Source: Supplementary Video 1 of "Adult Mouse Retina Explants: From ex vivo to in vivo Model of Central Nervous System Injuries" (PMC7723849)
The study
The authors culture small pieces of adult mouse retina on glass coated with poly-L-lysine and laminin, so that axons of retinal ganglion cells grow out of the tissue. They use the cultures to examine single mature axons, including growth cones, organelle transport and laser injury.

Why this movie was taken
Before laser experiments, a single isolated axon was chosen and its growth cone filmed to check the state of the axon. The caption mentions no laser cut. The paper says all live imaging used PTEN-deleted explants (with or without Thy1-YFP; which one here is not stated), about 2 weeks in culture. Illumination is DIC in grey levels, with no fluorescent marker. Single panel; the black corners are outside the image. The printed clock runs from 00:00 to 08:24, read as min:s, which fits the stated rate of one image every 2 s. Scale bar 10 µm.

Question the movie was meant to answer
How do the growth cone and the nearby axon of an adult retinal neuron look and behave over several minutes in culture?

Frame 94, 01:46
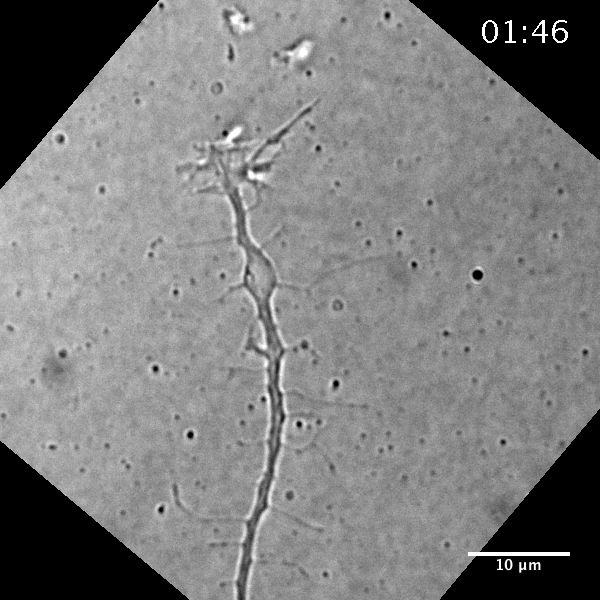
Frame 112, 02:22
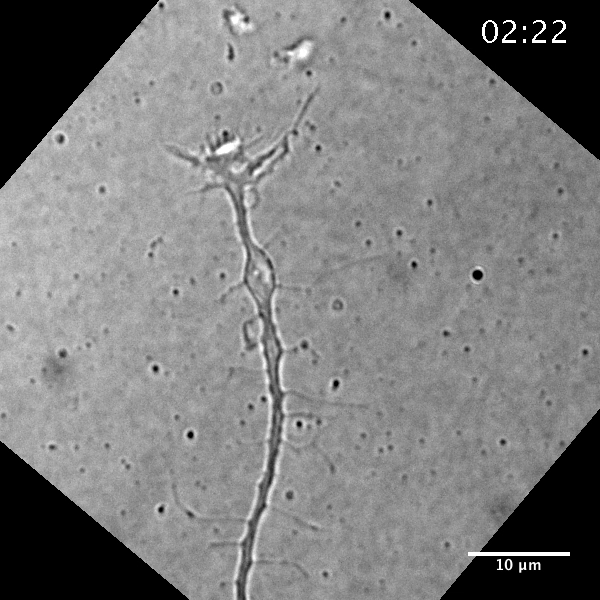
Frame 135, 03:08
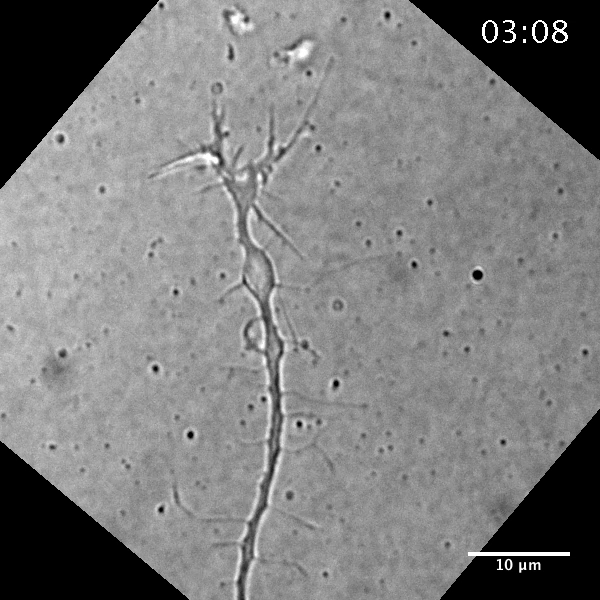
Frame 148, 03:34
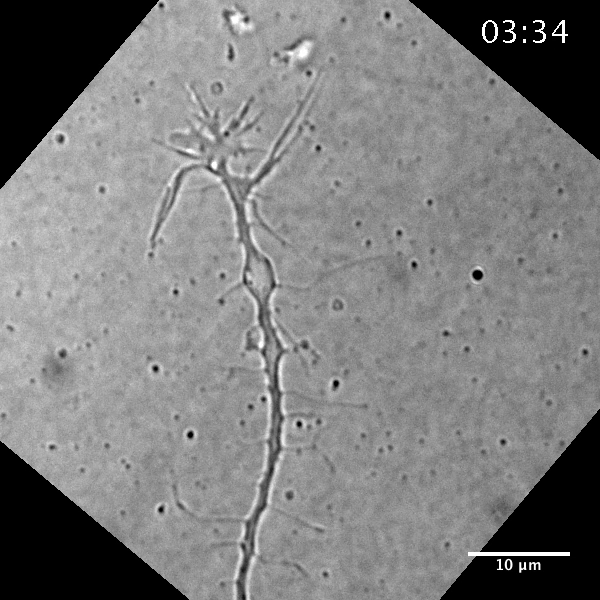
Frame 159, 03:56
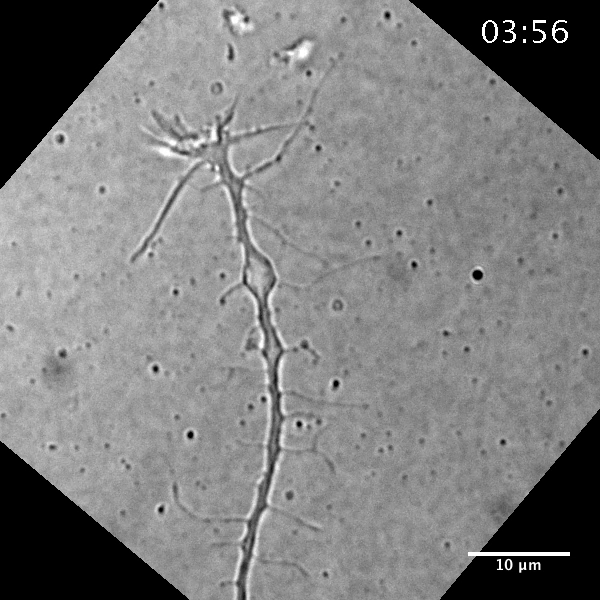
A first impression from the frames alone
A refractile packet sweeps rearward out of the growth cone and seems to re-emerge as a spike behind the swelling. Seen: a refractile fold stretches along the neck at about 02:04-02:08, clears from its front end, and refractile material then appears at the swelling. By 02:38 a dark ridge runs down the swelling's flank, and a spike projects from its rear at 02:52-03:08. The notes estimate close to 1 µm per second on the neck, far above the roughly 5 µm per minute rearward actin flow cited there. Established: waves reported along neurites usually travel toward the tip, so a fast packet going the other way is notable. Inference: the axon may return slack membrane or a bundle rearward and reuse it as protrusion. The link between the neck sweep and the later spike is probable, not proven.

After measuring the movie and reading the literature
Growth-cone fold moves backward; side spike follows
In one living adult mouse nerve fibre, a fold at the growing tip falls back along the fibre and moves past a swelling, and within half a minute a thin backward-pointing spike grows out behind it, apparently from the same material; one event in one actin-labelled fibre is compatible with this.

The tests that would settle the mechanism (3D imaging, a membrane tracer, myosin II inhibition) cannot be run on these files. What follows rests on one full event in one axon, with one compatible event in a second.

A growth cone normally draws its actin and surface folds backward into its own centre, where they are dismantled. Here something appears to go further: out of the cone, down the neck and past a swelling.

At 01:52-02:00 two very refractile folds rise at the cone. In the next 4 s a straight bright rod falls along the neck, its front moving at about 1.1 µm/s, probably a swing through the focal plane (inference). What follows is slower. Pixels brighter than in any quiet frame form a body whose front and rear both move backward, crossing the lower neck and right flank of the swelling at about 0.26 µm/s. From 02:28 a spike grows from the rear of the swelling at about 0.19 µm/s. For several frames a straight strand seems to join neck, flank and spike. Neck and spike signals are each unique in 253 frames and start 28 s apart; the image does not drift.

Several results count against a firm link. The front stalls and skips about 1 µm at the swelling's rear corner. Two coarser measures saw the rod and the spike but nothing between. The corridor was drawn after seeing the event. Shaft filopodia are also present without a recorded sweep. The first reader placed the spike 20 s too late and applied the 1 µm/s speed too widely.

Related movements occur in the same film: a veil on the other side slides down the neck and ends as a lateral filopodium, and a later filopodium shifts its foot rearward. In the actin film, bright actin leaves the cone as a rod and enters the swelling; the cone's share of signal falls from 0.39 to 0.09, and a rear-pointing spike lights up on the flank within seconds. A faint filopodium was already there, so this is compatible, not a confirmed repeat. The laser-cut films cannot test it.

The best reading is a cone protrusion that folds back, moves along the axon and ends as a shaft spike. Coincidence, a passive swing, or actin moving inside the axon remain possible. Reuse of membrane is not shown.

The parts of the paper I read, and Figures 1 and 4, do not report this. The nearest opened paper shows filopodia folding onto the cone and tubules moving back at about 10 µm/min; the step left as new is passage along the neck to a shaft spike. Only open papers were searched.

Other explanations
1. Two independent local events (about 20%). For: the stall and gap, and shaft filopodia are common here. Against: each signal is a one-off in the film, flank signal fills the interval, a joining strand is seen. A spike starting within about 15 frames after the neck event by chance is roughly 6% (my estimate, not a run test).
2. Passive swing only (about 10%): one long rear-pointing filopodium pivots and lands along neck and flank. For: the 1.1 µm/s front and the straight refractile rod. Against: the trailing edge leaves the cone over 8 frames and the spike tip keeps extending for about 16 s.
3. Actin or cytoplasm moving INSIDE the axon that triggers a new spike (about 10%). For: in Video 4 the actin fills the neck and then the swelling. Against in the main film: a sharp refractile rod and a strand apart from the swelling's outline. One plane cannot settle inside versus outside.
4. Focus, drift or encoding artefact (<2%): drift at most 0.15 px, no repeated frames, debris unchanged.
5. The bright spot already in the swelling (frames 94-107) as the packet: rejected; it is seen separately at the same time.

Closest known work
Nearest, PMC3337222 (opened; membrane retrieval in growth cones): filopodia detach from the substrate and fuse with the cone's dorsal surface, setting off waves of endocytosis; endocytic tubules up to 12 µm long move rearward to the central domain at about 10 µm/min, set there against actin flow of 5-6 µm/min. Same: protrusions folding onto the cone, rearward movement, speed similar to the later phase here. Left as new: passage out of the cone along the neck and past a swelling, followed by a shaft spike; not in the passages read.
PMC5736583 (opened): 3D DIC of growth cone filopodia shows retraction, rotation and retrograde motion toward the cone body. Same: swinging out of plane. Differs: no travel onto the shaft in passages read.
PMC8960877 (opened): filopodia twist, sweep and buckle; tracer beads move rearward at 150±131 nm/s in non-neuronal cells. Same: swinging and comparable speed. Differs: not axons.
PMC5741660 (opened): actin waves travel soma to tip at about 2-3 µm/min. Differs: opposite direction and several times slower.
PMC3623789, PMC9635824, PMC5372798: seen as search entries only.

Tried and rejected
Coarse flank z-score: no detection of the packet at the swelling, values mostly below zero; a per-pixel outlier test with null blocks was used instead. Thresholded edge tracking in a check found the neck rod and the spike as separate segments with nothing in frames 108-115. 60%-of-maximum front tracking in Video 4 was too noisy; the peak position is itself jumpy (51 at frame 304, 42 at 305, 69 at 306), so its speed is approximate. Scale-bar search failed in a check and worked in a check. Videos 2 and 3 set aside: no growth cone in view. Seven literature searches found no report of a cone protrusion becoming a shaft spike; closed papers were out of reach.

